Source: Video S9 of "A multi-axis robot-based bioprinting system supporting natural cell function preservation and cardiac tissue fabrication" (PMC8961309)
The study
The authors turn a six-axis robotic arm into a bioprinter, print cells under an oil bath onto tubular poly L-lactic acid scaffolds coated with Matrigel, culture them in a perfused bioreactor, and test how the printed cells survive and function.

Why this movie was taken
It belongs to the print-and-differentiate experiment. Undifferentiated human embryonic stem cells (H9) were printed onto a tubular scaffold in 3 print-and-culture cycles, cultured for 2 days, then taken through a WNT-pathway cardiovascular differentiation protocol inside the bioreactor, with angiogenic factors in the perfusion medium from day 8. The file opens with a title card. The footage, labelled day 180 post differentiation, has an overview on the left and, on the right, an enlargement of the boxed edge region. No fluorescent marker is stated; the image looks like ordinary light imaging. Scale bar 0.5 mm (right panel). Frame interval and playback speed are not given.

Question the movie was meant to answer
Does the tissue show any activity at this late time point, and if so, where and with what pattern over time?

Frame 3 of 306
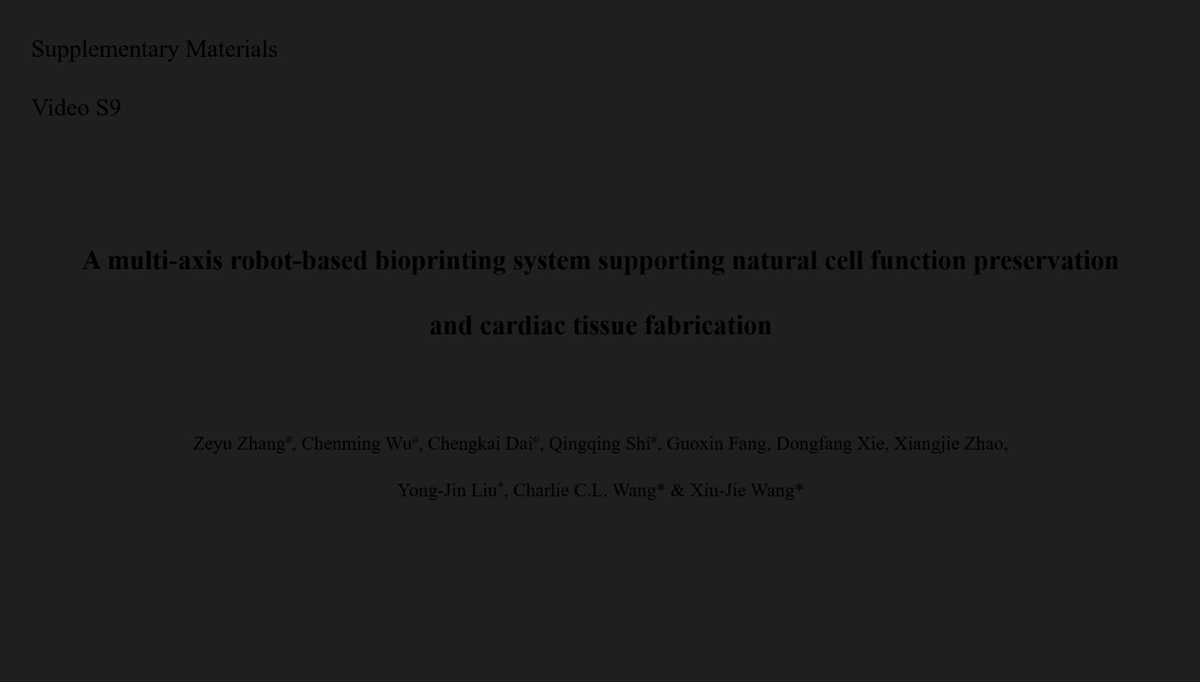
The system is a cardiac-directed tissue grown from H9 human embryonic stem cells, printed in three rounds onto a Matrigel-coated poly L-lactic acid tube and differentiated there under perfusion. Matrigel gives the cells laminin-rich matrix to grip, and the scaffold supplies the shape and a stiff mechanical load. In other work, timed WNT activation pushes pluripotent cells into mesoderm, and later WNT inhibition steers that mesoderm toward cardiomyocytes. The angiogenic factors added from day 8 were probably meant to favour endothelial cells, which could help sustain a thick tissue.

If cardiomyocytes formed and survived to day 180, they could fire on their own, as stem-cell-derived cardiomyocytes commonly do. Each action potential admits calcium through L-type channels, ryanodine receptors release more from the sarcoplasmic reticulum, and sarcomeres shorten; gap junctions carry the excitation to neighbours. Without a calcium or voltage reporter, the movie can show only the mechanical end of this chain. Rhythmic, returning displacement of the tissue edge would support contraction, whereas drift or bulk sway could come from fluid flow.

The tissue's state is still unknown: this frame is the title card, whose words "cardiac tissue fabrication" state the authors' aim but are no evidence of beating.

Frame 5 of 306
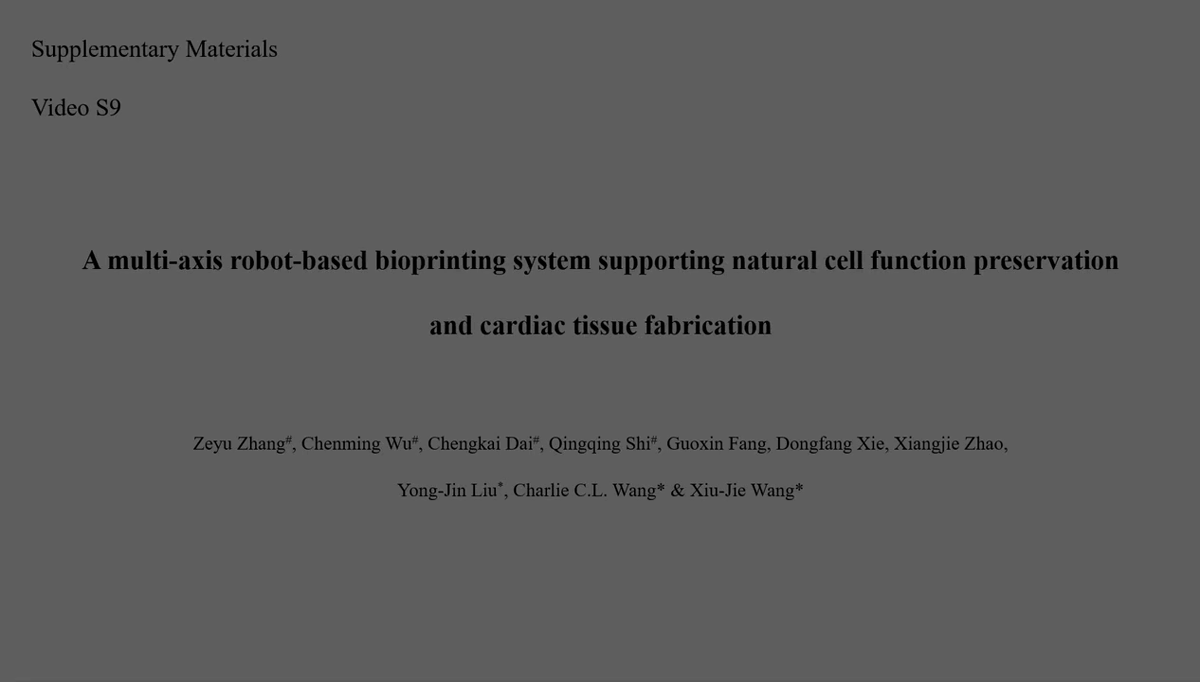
The tissue has not come into view yet, so this interval says nothing about whether its cells survived, became cardiomyocytes or contract; the title card is only fading in, and that brightening is a video edit with no biological meaning. The question from the first note stays open.

When the day 180 footage begins, the useful test will be how the tissue edge moves within each cycle. In other stem-cell-derived cardiac tissues, shortening is usually brief and is followed by relaxation as SERCA returns calcium to the sarcoplasmic reticulum and the stretched matrix recoils, with a rest before the next beat. Movement confined to one stretch of the edge would suggest a local contractile patch, or cells elsewhere held still by the stiff scaffold, whereas the whole construct shifting together would fit flow or handling better.

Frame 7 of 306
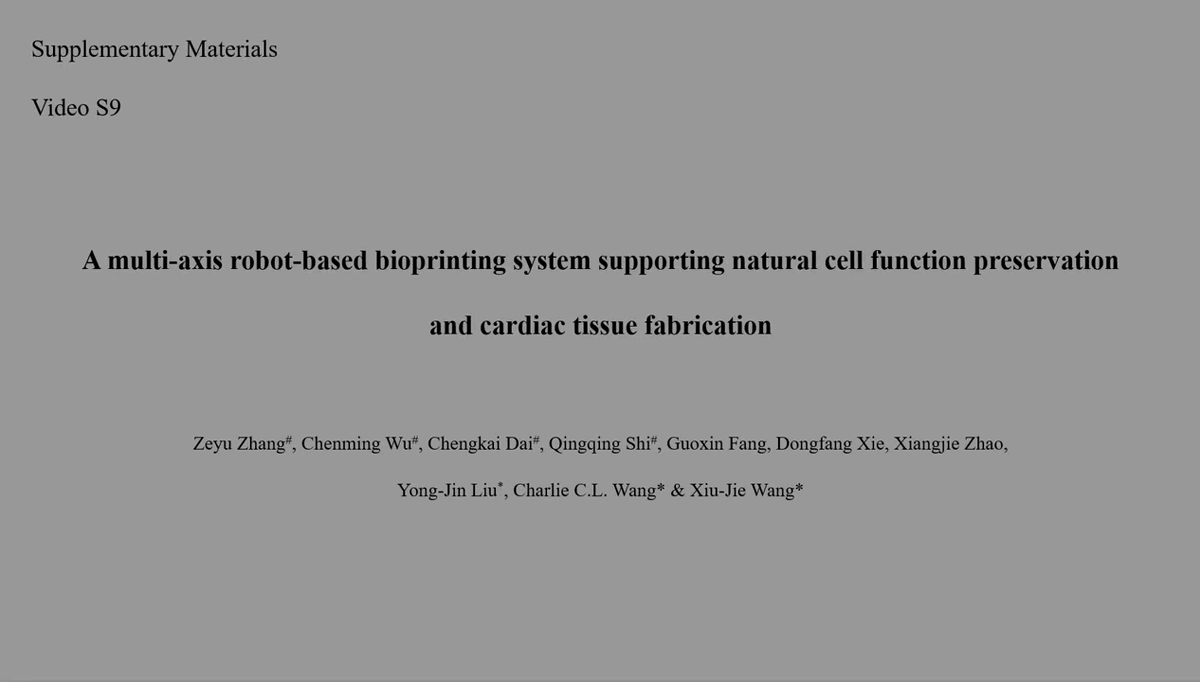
The day 180 tissue is still out of view, so its cells have shown neither activity nor silence; only the title card has continued to fade in.

One point for reading the footage that follows is what the age of the tissue would imply. In other work, stem-cell-derived cardiomyocytes kept for months tend to align their sarcomeres better, yet often retain immature pacemaking, with funny current and weak inward-rectifier potassium current letting the membrane drift to threshold unaided. Spontaneous beating at day 180 would therefore show that some excitable, contractile cells had survived, but would not by itself mean adult-like maturity. A still edge would be ambiguous too: the cardiomyocytes could be lost, overgrown by fibroblast-like cells, electrically quiescent, or too firmly held by matrix and scaffold to move visibly.

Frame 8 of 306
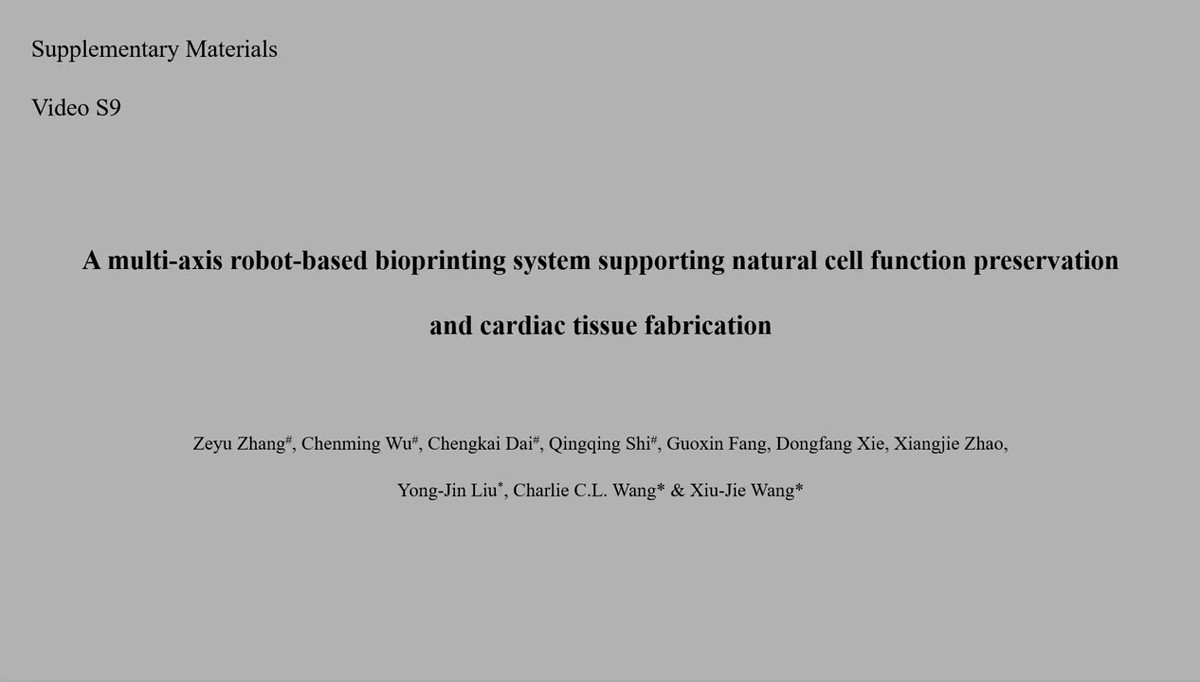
The printed tissue has still not been shown, so nothing can be said yet about its survival, excitability or contraction; only the title card has brightened a step further, which is video editing.

One point not yet raised is how the three print-and-culture cycles could shape what appears later. Cells laid down in successive rounds probably had time to attach and form cadherin contacts before the next layer arrived, giving a thicker, more continuous tissue than a single print. In other cardiac tissues, continuity matters because connexin-43 gap junctions must link neighbours for one pacemaking site to drive the rest. If coupling is good, separate parts of the edge should move together or in a fixed sequence; if non-muscle cells or matrix divide the cardiomyocytes, patches could beat at independent rates. The day 180 footage may help distinguish these.

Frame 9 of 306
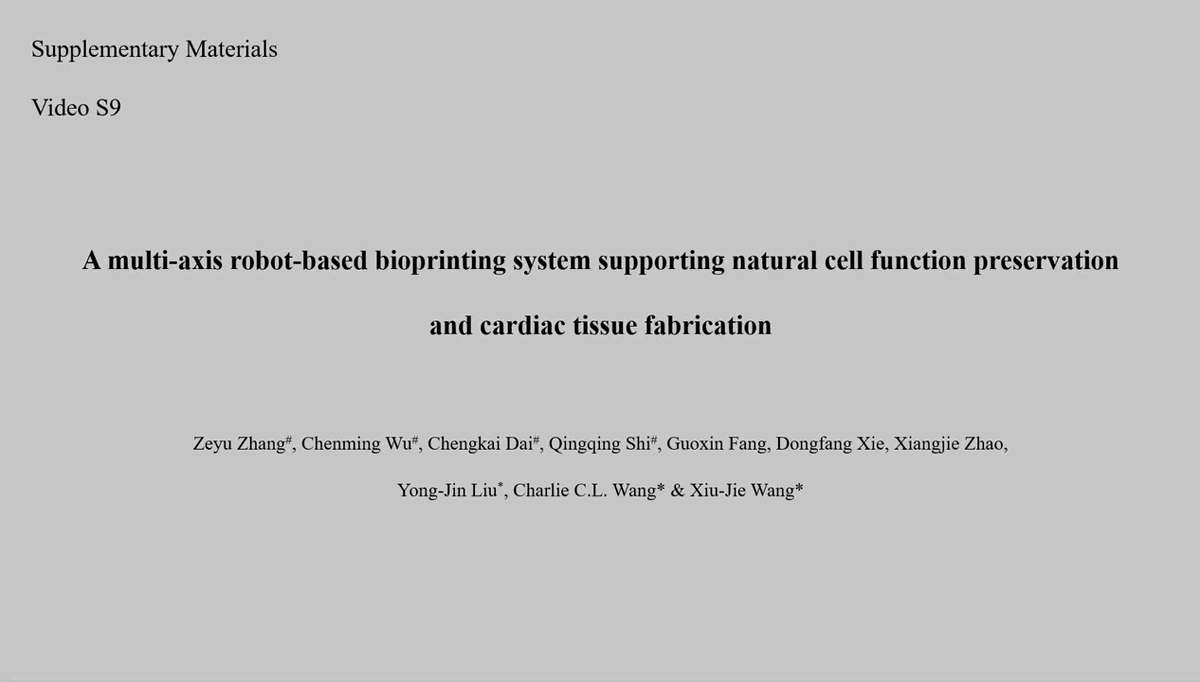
The tissue remains out of view, so its cells have shown neither contraction nor stillness in this interval; the title card is simply brighter again, which is editing.

One further consideration for the day 180 footage is supply. In other engineered cardiac tissues, oxygen diffuses only about 100 to 200 micrometres into dense, metabolically active muscle, so cardiomyocytes far from flowing medium tend to die or stop contracting unless vessels or perfusion reach them. Cells near the free surface of this construct would probably be best supplied and also least restrained by the scaffold. Activity limited to the edge could therefore reflect better survival there, freer movement there, or just the fact that a boundary makes small displacements easier to see in unlabelled light imaging. Edge motion alone would not show that the interior is inactive.

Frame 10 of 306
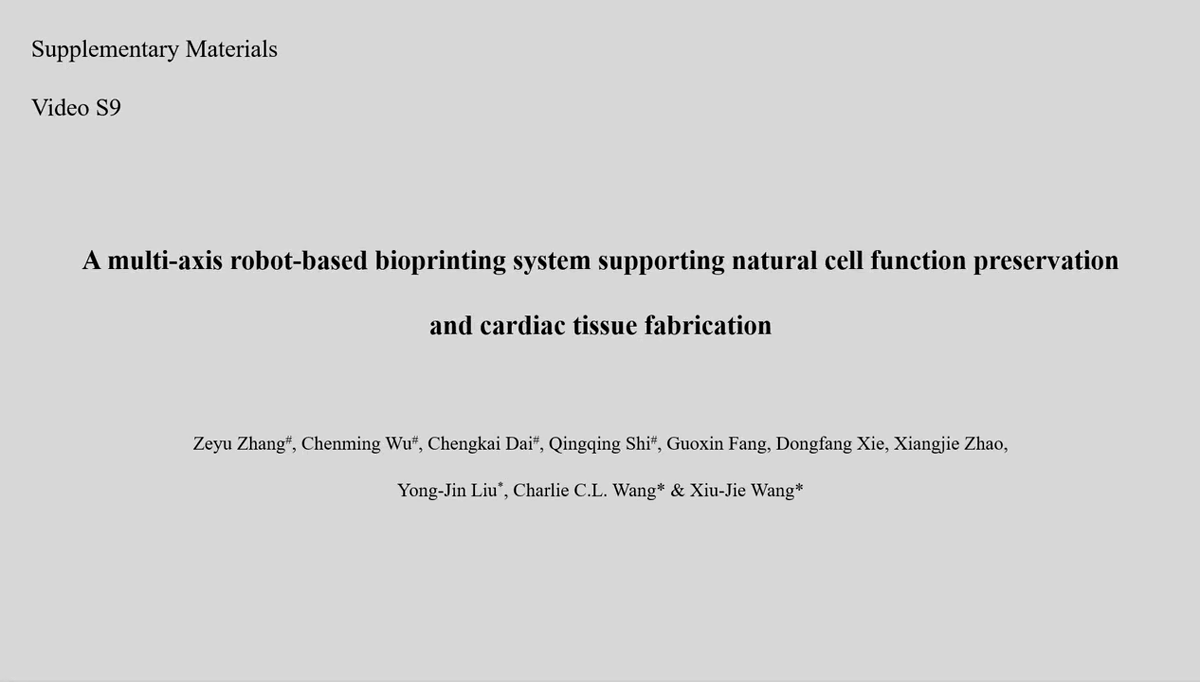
The printed tissue is still not in view, so its cells show neither contraction nor quiescence here; the title card has only brightened another step in its fade-in, which carries no biological information.

One limit to keep in mind for the day 180 footage is rate. In other work, stem-cell-derived cardiomyocytes beat spontaneously at anything from a few to several tens of beats per minute, set by how fast the pacemaking cells depolarise and by temperature, which often falls when a construct is moved from incubator to microscope. Because the frame interval and playback speed are not given, any rhythm can be described by its regularity and by the relative lengths of shortening, relaxation and rest, but cannot be converted into a true beating rate.

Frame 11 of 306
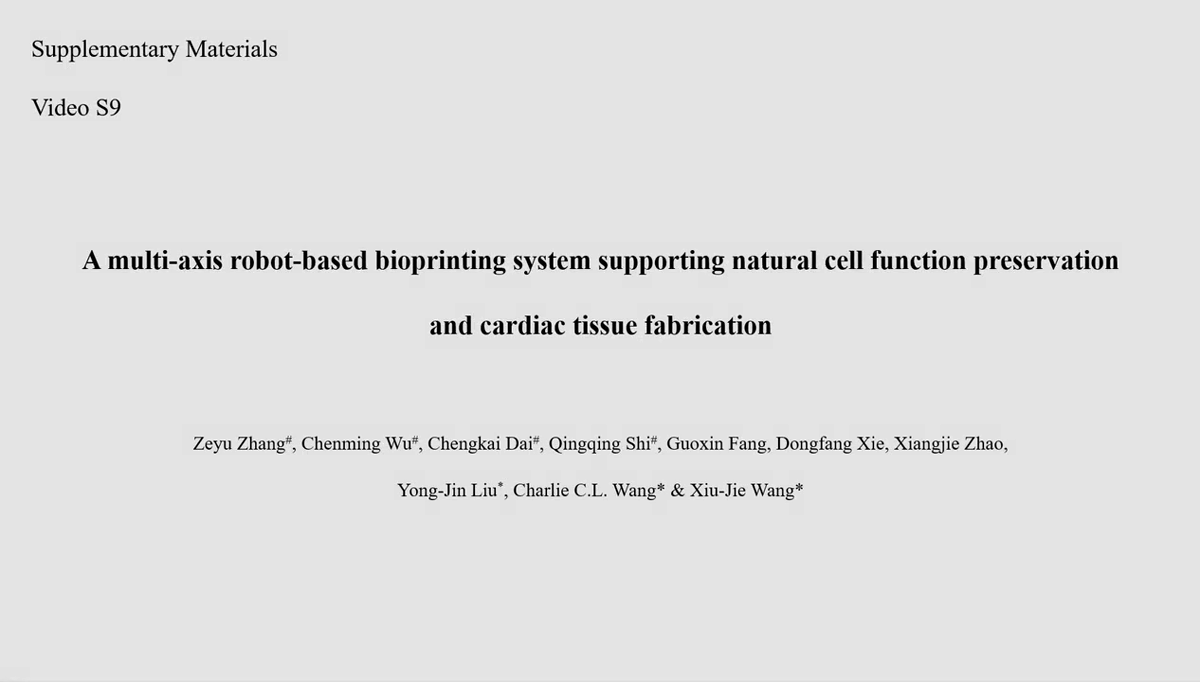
The printed tissue is still out of view, so its cells have shown neither contraction nor quiescence over this interval; the title card has only brightened further, which is editing.

One alternative to hold ready for the day 180 footage is which muscle cell would be doing any moving. A cardiovascular protocol can also yield smooth muscle cells, since in other work these share mesodermal progenitors with cardiomyocytes and endothelium. Smooth muscle contracts through calmodulin and myosin light-chain kinase, a slow route that usually gives shortening over seconds or longer, whereas calcium binding to troponin C gives cardiomyocytes a quick twitch. Brisk, repeated twitches would therefore favour cardiomyocytes and slow, sustained tightening would favour smooth muscle, but the unknown playback speed weakens that test, and cell identity would still need markers such as cardiac troponin T.

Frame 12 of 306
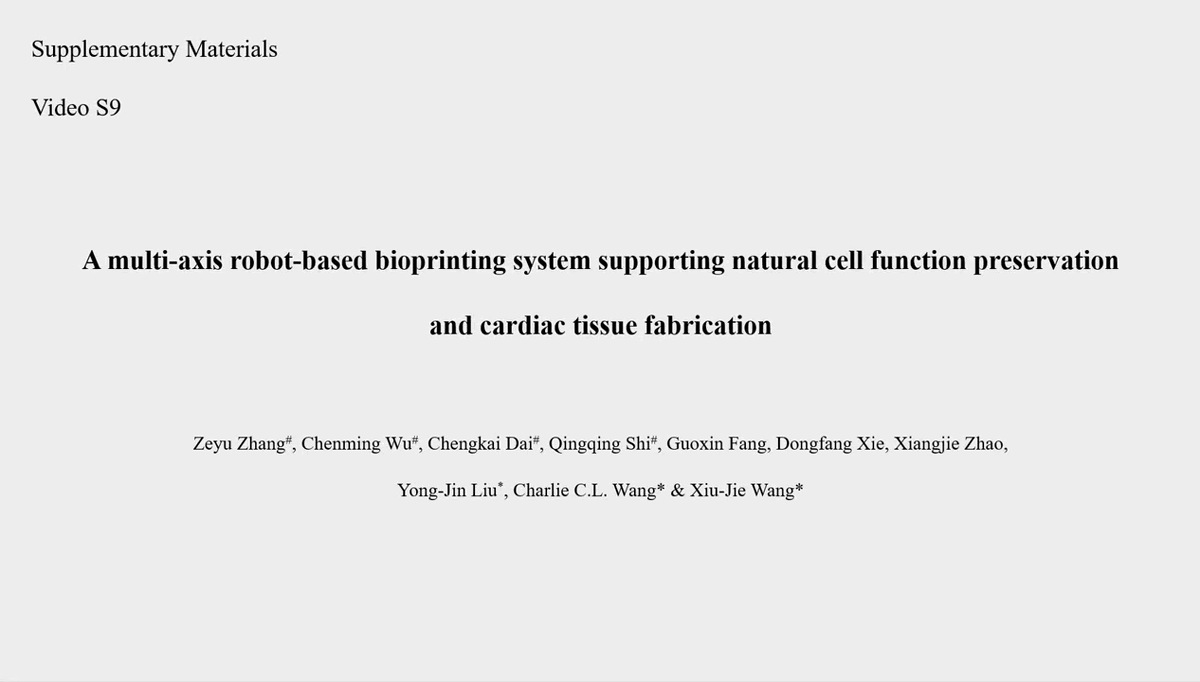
The printed tissue is still out of view, so its cells have shown neither contraction nor quiescence in this interval; the title card has only brightened one more step, which is editing.

One further caution for the day 180 footage is that a moving piece of edge need not be the piece that is contracting. In other engineered heart tissues, cardiomyocytes pull through integrins and cadherins on matrix and neighbouring cells, so fibroblast-like cells or bare matrix nearby can be dragged along passively. A contractile patch would probably draw surrounding material toward itself, while tethered material would be stretched or carried toward the patch. The direction of displacement along the edge could therefore help locate the source of force, though a source lying out of focus or deeper in the tissue could be missed.

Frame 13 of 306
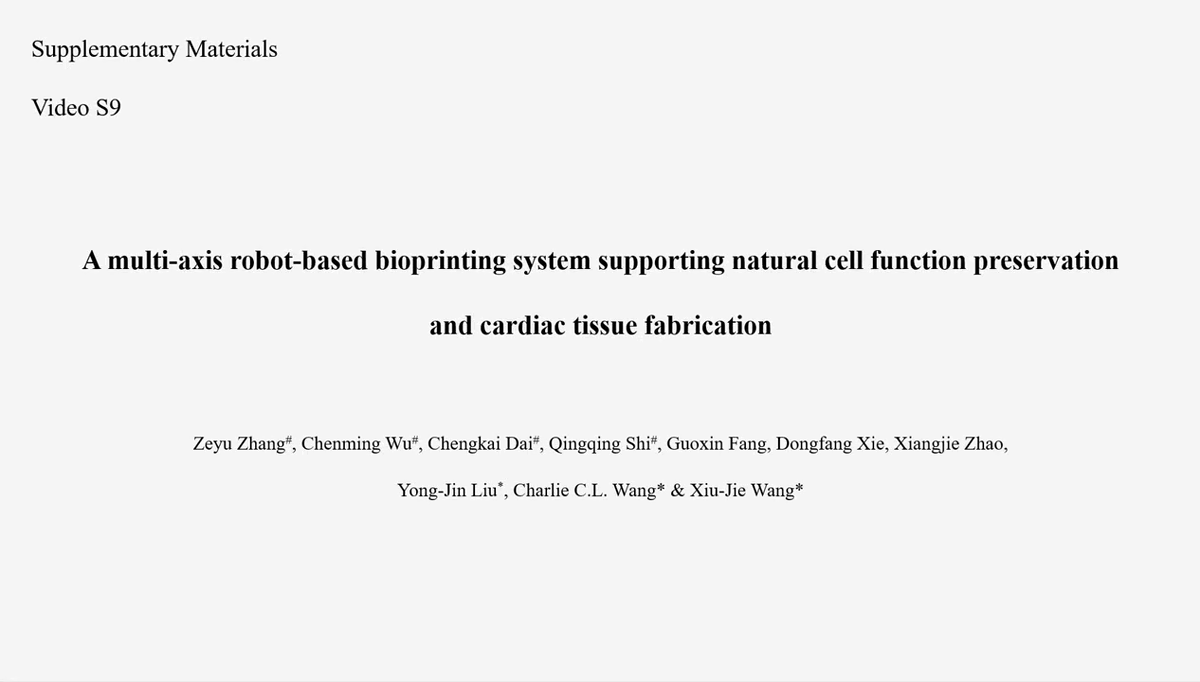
The day 180 tissue is still out of view, so its cells have shown neither contraction nor quiescence; the title card is only nearing full brightness, which is editing.

One point not yet raised is how the cells' surroundings may have changed over six months. In other work, poly L-lactic acid hydrolyses slowly, over many months to years, so the tube probably still holds the tissue stiffly at day 180. Matrigel is much less durable, and stromal cells commonly replace it with their own collagen and fibronectin. Cardiomyocytes anchored close to the polymer could therefore generate force with almost no visible shortening, while those in tissue overhanging the edge could shorten more freely. The size of any movement would then reflect local restraint as well as contractile strength.

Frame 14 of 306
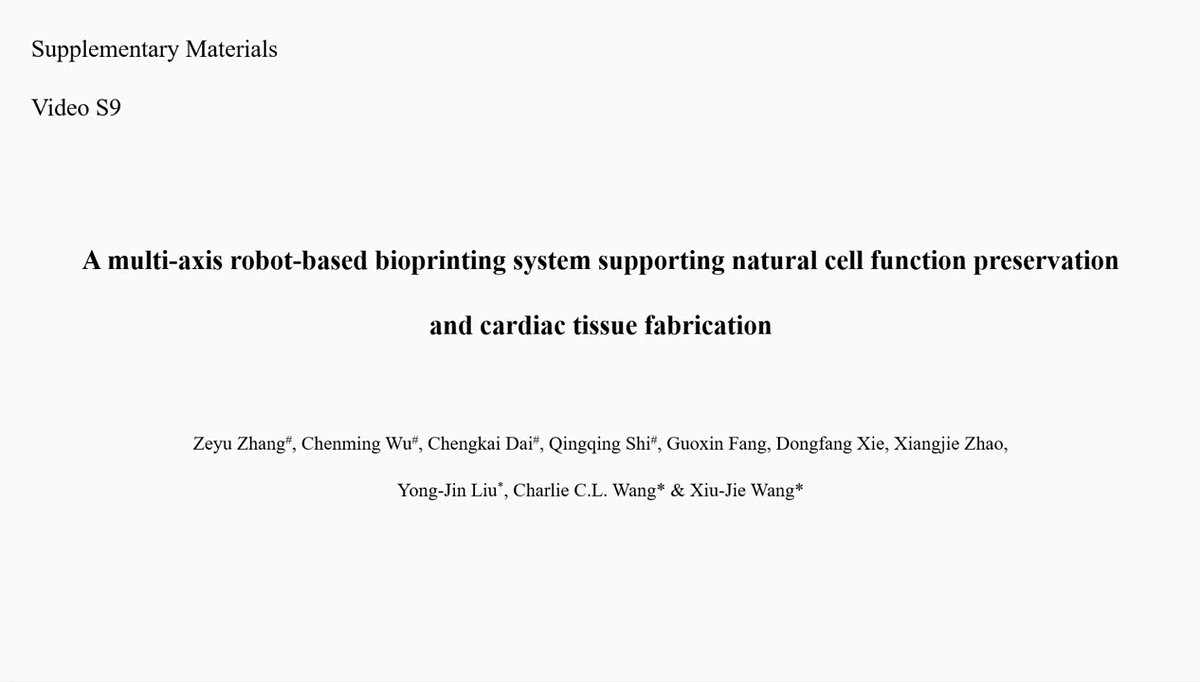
The day 180 tissue is still out of view, so its cells have shown neither contraction nor quiescence. The title card has only reached almost full brightness, which is editing, and its phrase "natural cell function preservation" is the authors' claim and no evidence of function here.

If the footage does show beating, its regularity will be worth reading separately from its presence. In other stem-cell-derived cardiac tissues, evenly spaced beats suggest one dominant pacemaking site and reliable calcium reuptake between beats. Variable intervals or skipped beats can come from competing pacemakers, patchy conduction or spontaneous calcium release from the sarcoplasmic reticulum. Unlabelled imaging could show such irregularity but could not by itself separate these causes.

